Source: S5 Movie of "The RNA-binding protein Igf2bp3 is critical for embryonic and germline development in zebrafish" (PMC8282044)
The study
The authors compare wild-type zebrafish embryos with mutants lacking Igf2bp3, and examine early development and the germline, including the primordial germ cells (PGCs), the precursors of the gametes, which migrate through the embryo.

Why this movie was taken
It is the wild-type control for a close-up analysis of the surface protrusions of individual PGCs; a companion movie shows the mutant. The embryo is at about 10 hours post-fertilisation (bud stage). PGC membranes are labelled by injected mRNA for farnesylated eGFP carrying the nos1 3'UTR (shown in grey; bright = membrane label). Single panel, live spinning disk confocal. The printed arrow shows that the embryonic midline lies to the right. The methods for this type of imaging give a 60x objective, maximum intensity projections of z-stacks with 0.5 µm steps, and one stack every 10 s for 2-10 min; the exact interval for this file is not stated. 60 frames; no clock or scale bar is printed.

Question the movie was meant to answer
What protrusions do wild-type PGCs make, how do they change over time, and do they have any orientation relative to the midline?

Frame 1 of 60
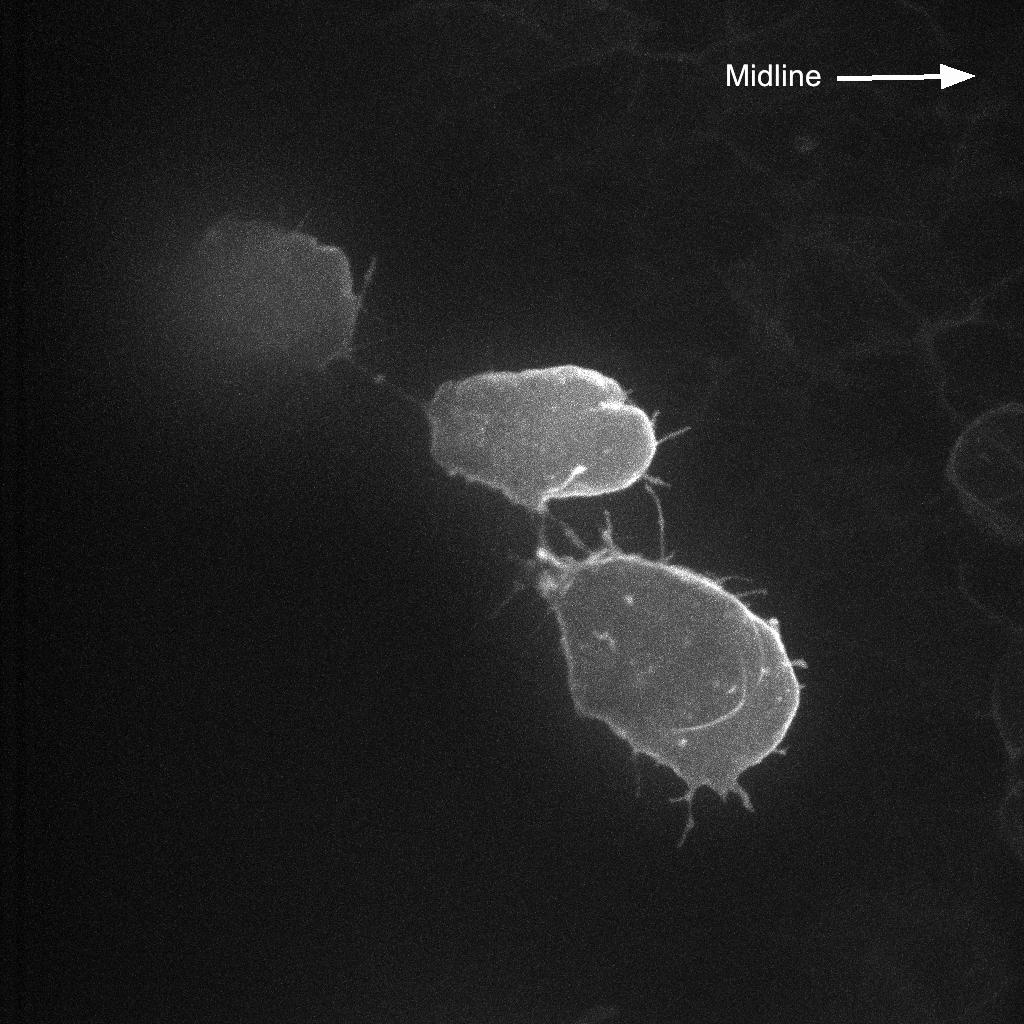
These are primordial germ cells (PGCs), migrating individually among somatic cells at bud stage. Farnesylated eGFP outlines their membranes; the nos1 3'UTR preserves its mRNA in germ cells while somatic cells clear it, so the somatic neighbours toward the midline show only faint outlines. From other work, zebrafish PGCs advance with blebs: actomyosin contraction drives cytoplasm forward where membrane detaches from the cortex, and actin then rebuilds beneath it. They also extend thin filopodia that help sense the guidance cue Cxcl12a through Cxcr4b. This wild-type control asks which protrusions PGCs form, how long they last and whether they favour the midline.

Three PGCs lie within reach of one another. The central cell already looks polarised: a smooth, rounded lobe, probably a bleb, bulges toward the midline between two bright membrane folds and carries a few short filopodia. The large neighbour bears fine, sometimes branched filopodia on several sides, plus a dense tuft facing the central cell; a curved membrane line inside its midline-facing end could mark the base of a bleb or overlapping membrane in the projection. Thin threads span the gaps between cells, perhaps filopodia or retraction fibres. A still cannot show whether any lobe is advancing or which cell owns each thread.

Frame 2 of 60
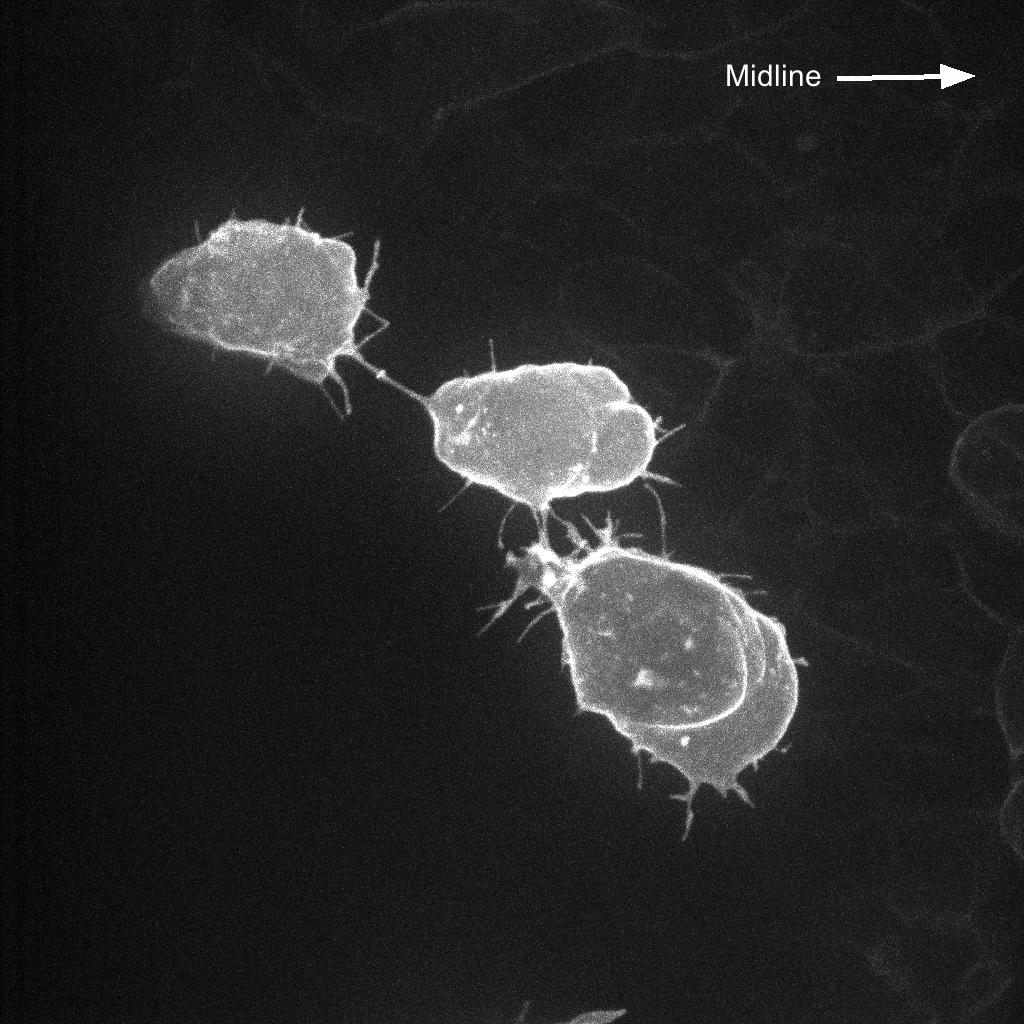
The PGCs hold their positions, and the apparent burst of protrusions is probably not new growth. The whole outlying cell and even the somatic outlines sharpen together, so this projection evidently captures more depth than the first. The central cell's midline-facing lobe has not advanced, so it is not visibly inflating over this interval.

With more of each surface visible, all three PGCs bear filopodia in several directions, not just toward the midline. The outlying cell and the central cell are joined by a straight thread that flares at both ends and carries a bead. It could be a filopodial contact or retraction fibre, or possibly a cytokinetic bridge with its midbody between daughters.

The curve inside the large neighbour now nearly encloses a rounded body. A membrane marker should not label the cortex left at a bleb base, so I now favour a membrane fold or two overlapping PGCs over my earlier bleb-base suggestion.

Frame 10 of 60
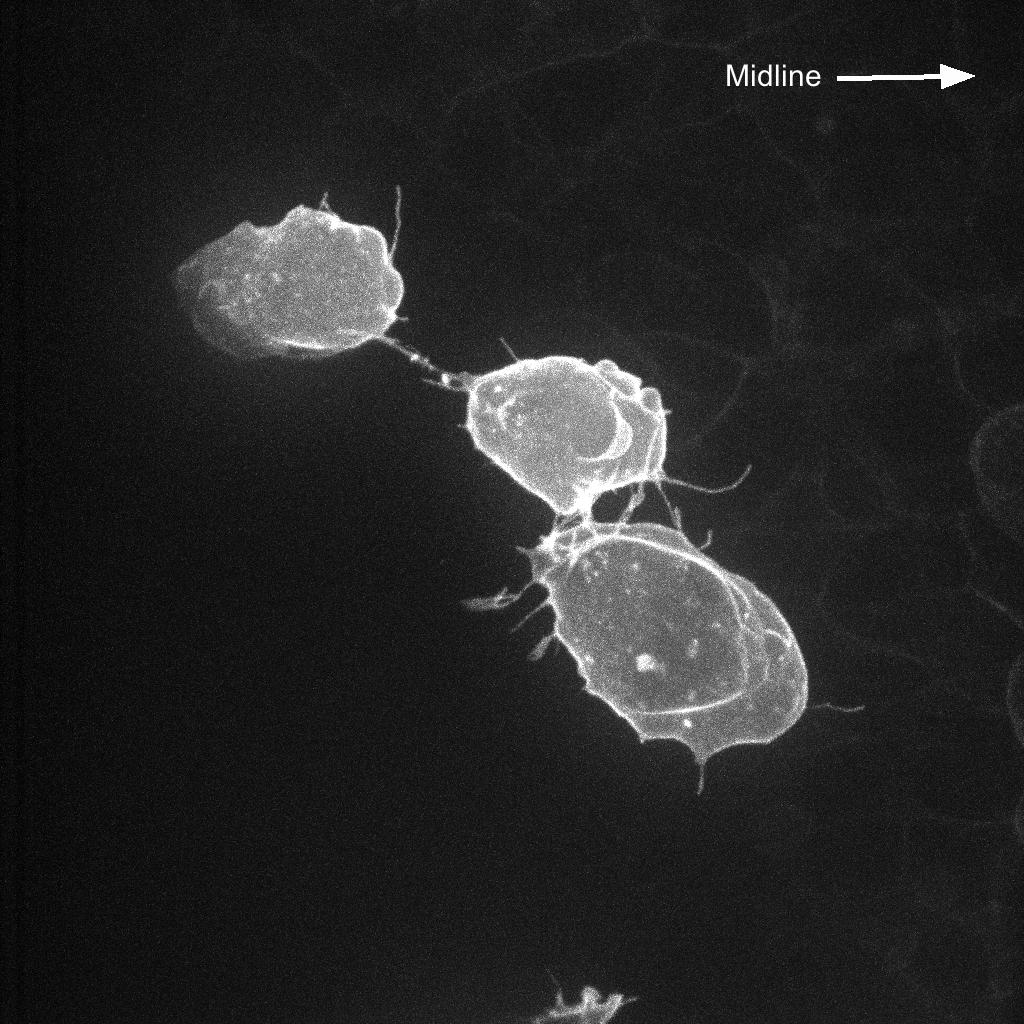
The PGCs are remodelling their surfaces quickly but barely travelling: the outlying and central cells shift toward the midline, though the somatic cells drift that way too. The outlying cell inflates a round bleb on its far lateral corner, away from the midline, by frame 4, then reabsorbs it within about five frames, so blebbing here is not strictly midline-directed. Its filopodia, by contrast, are almost all on its midline-facing side. Pressure-driven detachment followed by cortex rebuilding would explain the bleb's turnover.

The central cell's midline-facing lobe merges into the body as its rear draws in. Small blebs then bud at that front, and a bright crescent appears inside the outline, probably folded membrane. Such a curve can therefore arise in one PGC, weakening the overlapping-cells reading of the large neighbour, whose outer membrane now spreads beyond its own inner curve.

Filopodia also turn over: long ones now reach midward from the central and large cells, while others still point away. The intercellular thread keeps its single bead as the gap it spans widens. New filopodia sprout beside it from the central cell, and their bright base only resembles a second bead. A thread that survives this stretching is less like an ordinary filopodium, so a bridge or a tether remains possible.

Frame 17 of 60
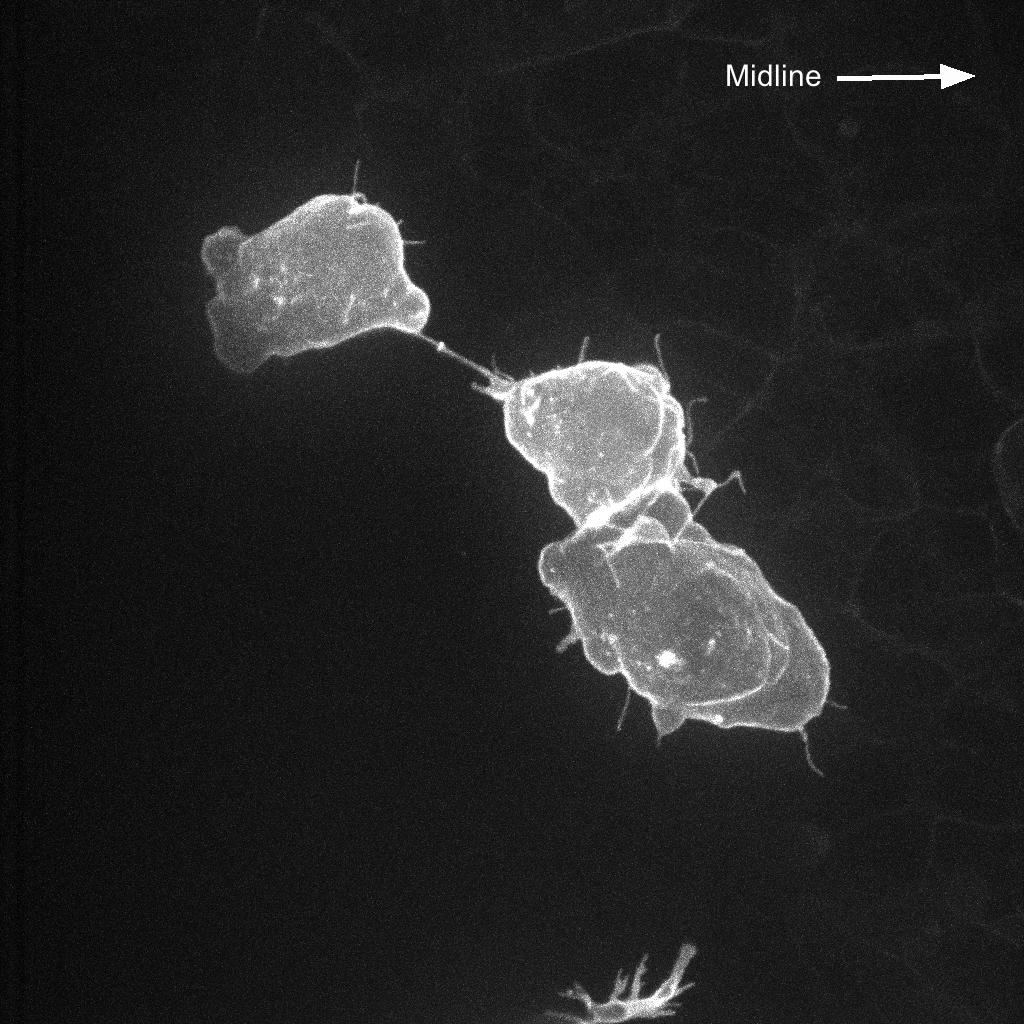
The PGCs are in a burst of blebbing pointed in many directions, with little migration of their own. In other work, zebrafish PGCs alternate polarised runs with apolar phases in which they protrude on all sides and do not migrate (PMC8260996); these cells may be in such a phase. The outlying cell pushes a round bleb away from the midline, then a second lobe beside it, and finally a bleb on its midline-facing side, near the thread. The large neighbour, previously edged mostly by filopodia, swells blebs along its outward flank. Cortical contraction is probably raising pressure throughout each cell, with membrane giving way wherever its attachment is weak. The PGCs' midward shift is close to that of the somatic cells, so tissue convergence probably carries most of it.

Between the central and large cells, lobes fill the gap that threads had spanned, and the two meet along a broad interface; filopodial contact may have preceded this, but adhesion is not shown. Filopodia persist alongside blebs, and a fourth PGC extends long, finger-like protrusions, partly midward.

The thread from the outlying cell still carries one bead. The filopodia beside it shrink back into a spur at the central cell, and the thread remains intact, so a cytokinetic bridge stays plausible.

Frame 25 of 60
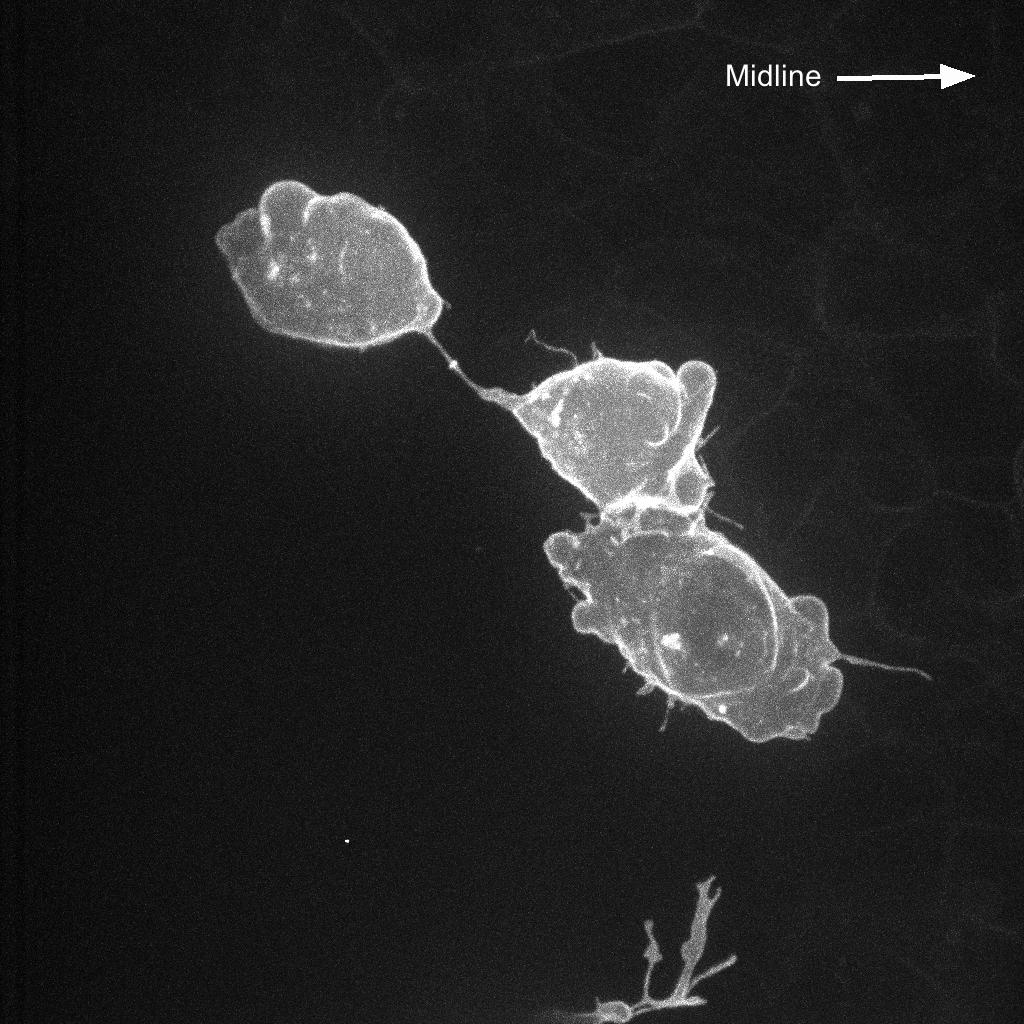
The PGCs keep swapping one bleb for another, but their protrusion styles now differ. The outlying cell absorbs its midline-facing bleb, then puts out new ones along its lateral flank and far side, so weak spots in its cortex seem to shift rather than settle into a front. The central cell blebs repeatedly on its midline side, but a small bleb also swells and subsides at its rear, beside the thread. The large neighbour extends one long filopodium midward while blebs swell around its base, and it also blebs on its outward flank: local bias, but no exclusive orientation.

Both thread ends draw into cones, most strikingly on the central cell, suggesting that the thread bears tension. Its single bead persists near the middle of the thin part, favouring a cytokinetic bridge over a filopodial contact; other work finds that zebrafish PGCs divide about three times on the way to the gonad (PMC8260996), so recent sisters are possible here.

The large neighbour's inner contour stays smooth while the outer edge remodels, reviving my overlapping-PGC reading, though a nuclear envelope is possible. The fourth PGC replaces its tuft with fewer, longer, branched extensions, running more along the midline than toward it.

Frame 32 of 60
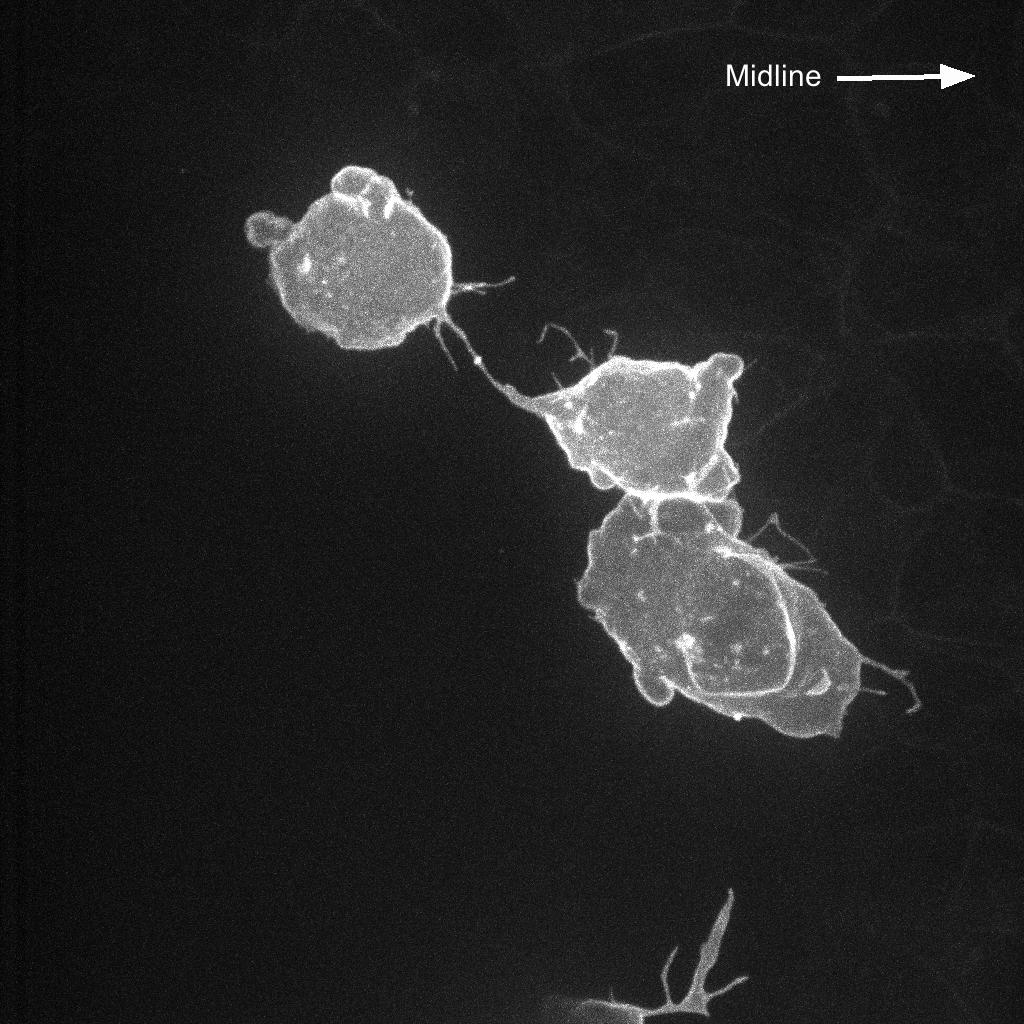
The outlying PGC switches from bleb-dominated edges to a mixed state: its broad far-side bleb is drawn in and the body rounds up, leaving a small bleb on a narrow neck. Filopodia meanwhile lengthen from nubs on its midline-facing side, and then a fresh bleb cluster swells laterally. Contractile cortex rebuilt under the old bleb probably drives the retraction; separate actin polymerisation would extend the filopodia. This moves its rear midward but barely advances its front, while the other PGCs shift by similar small amounts, so directed migration is still not shown.

The central cell resorbs most of its midline-facing lobe. The large neighbour's blebbed edges flatten, and its midward filopodium hooks and is joined by another, though a new bleb forms on its outward flank.

The large neighbour's inner contour becomes angular and open, making a nuclear envelope less likely than overlapping PGCs or a membrane fold. The beaded thread persists but curves at times, so my tension reading was too strong; a bridge remains plausible.

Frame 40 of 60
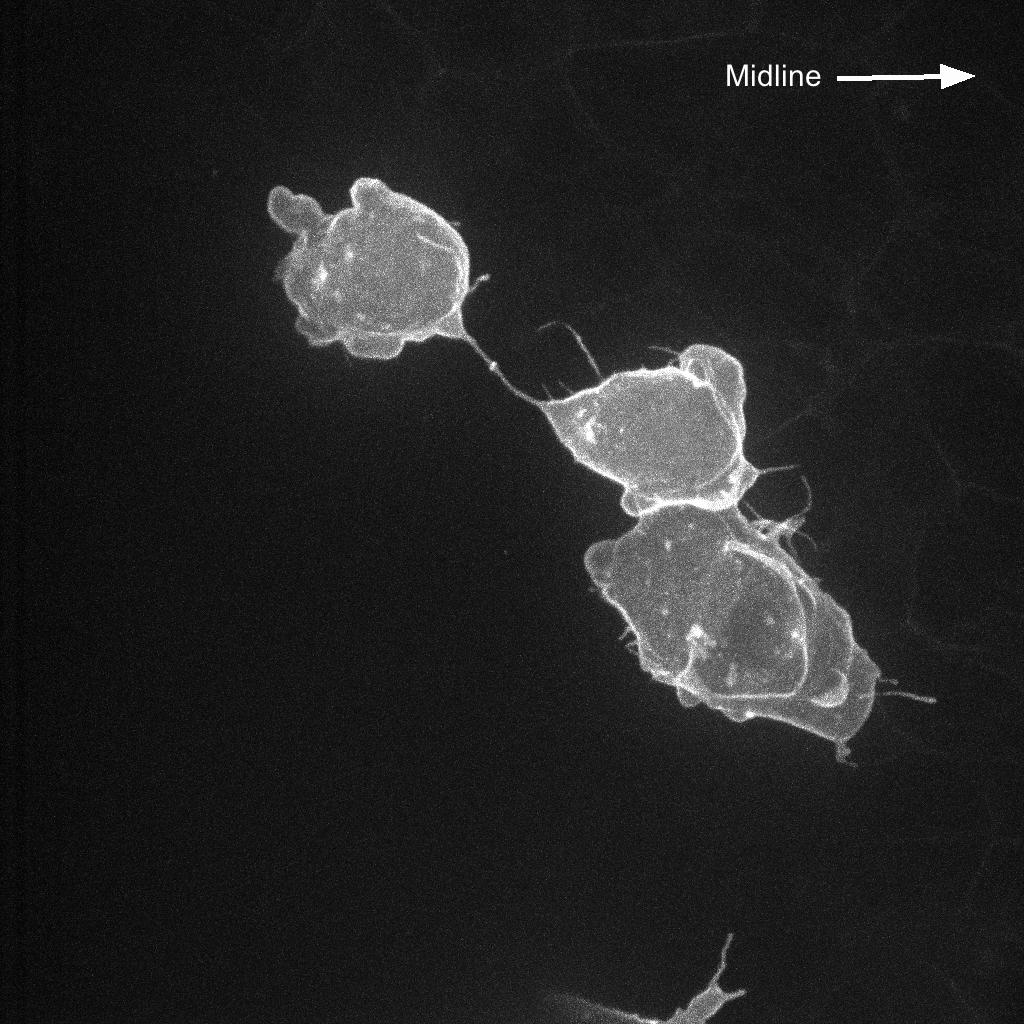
The central PGC now builds its longest-lasting bleb so far, at a lateral corner of its midline-facing side. A knob swells into a round bleb and then widens along that flank instead of being reabsorbed at once. Bright lines at its base probably mark folded membrane; in other studies of zebrafish PGCs, membrane invaginations at the cell front provide extra membrane for expanding blebs (PMC8260996). The cell body moves little, so even a sustained bleb is not yet productive migration.

The outlying PGC briefly blebs midward, then mainly laterally and on its far side as its midward filopodia shorten. The large neighbour flattens its outward blebs, then forms another. A rounded lobe now abuts its inner contour, modestly favouring an overlapping PGC.

The beaded thread straightens as its thick central-cell end thins, while the two cells stay about the same distance apart. Some slack may have been taken up, so modest tension remains possible, but active reeling-in is not shown. The fourth PGC's long protrusion thins and shortens.

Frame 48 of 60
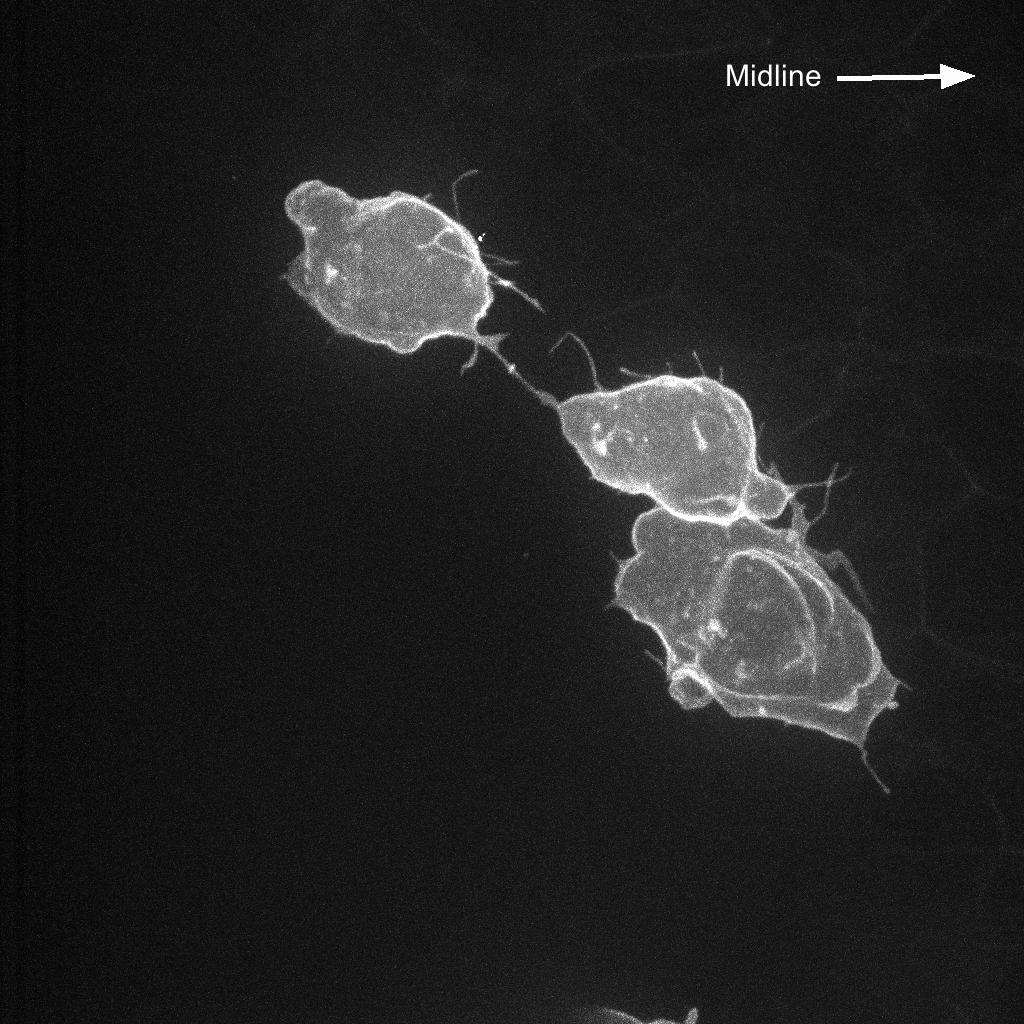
The central PGC relocates its active front rather than advancing it. Its sustained lateral bleb lasts for most of this interval, then flattens quickly into the body as a new bleb rounds up at the opposite corner of the midline-facing side. Cortex rebuilding probably stiffens the old site, so pressure finds another weak spot; a bright curved fold left inside may be stored membrane.

The outlying PGC makes brief midward blebs, then a larger one on its far side that is already shrinking, while several filopodia lengthen midward. Its filopodia favour the midline here, as in earlier intervals, but its blebs do not. The two protrusion types therefore seem to be oriented separately; in other work on PGCs, filopodia and blebs were likewise distributed independently (PMC4397908). The large neighbour's outward flank wrinkles and then swells a round bleb.

Within the large neighbour, a smooth lobe expands midward past the older inner arc, which persists. A blebbing, overlapping PGC fits best, though folds remain possible. The beaded thread keeps its length. All three PGCs shift slightly midward, at least partly with the surrounding tissue.

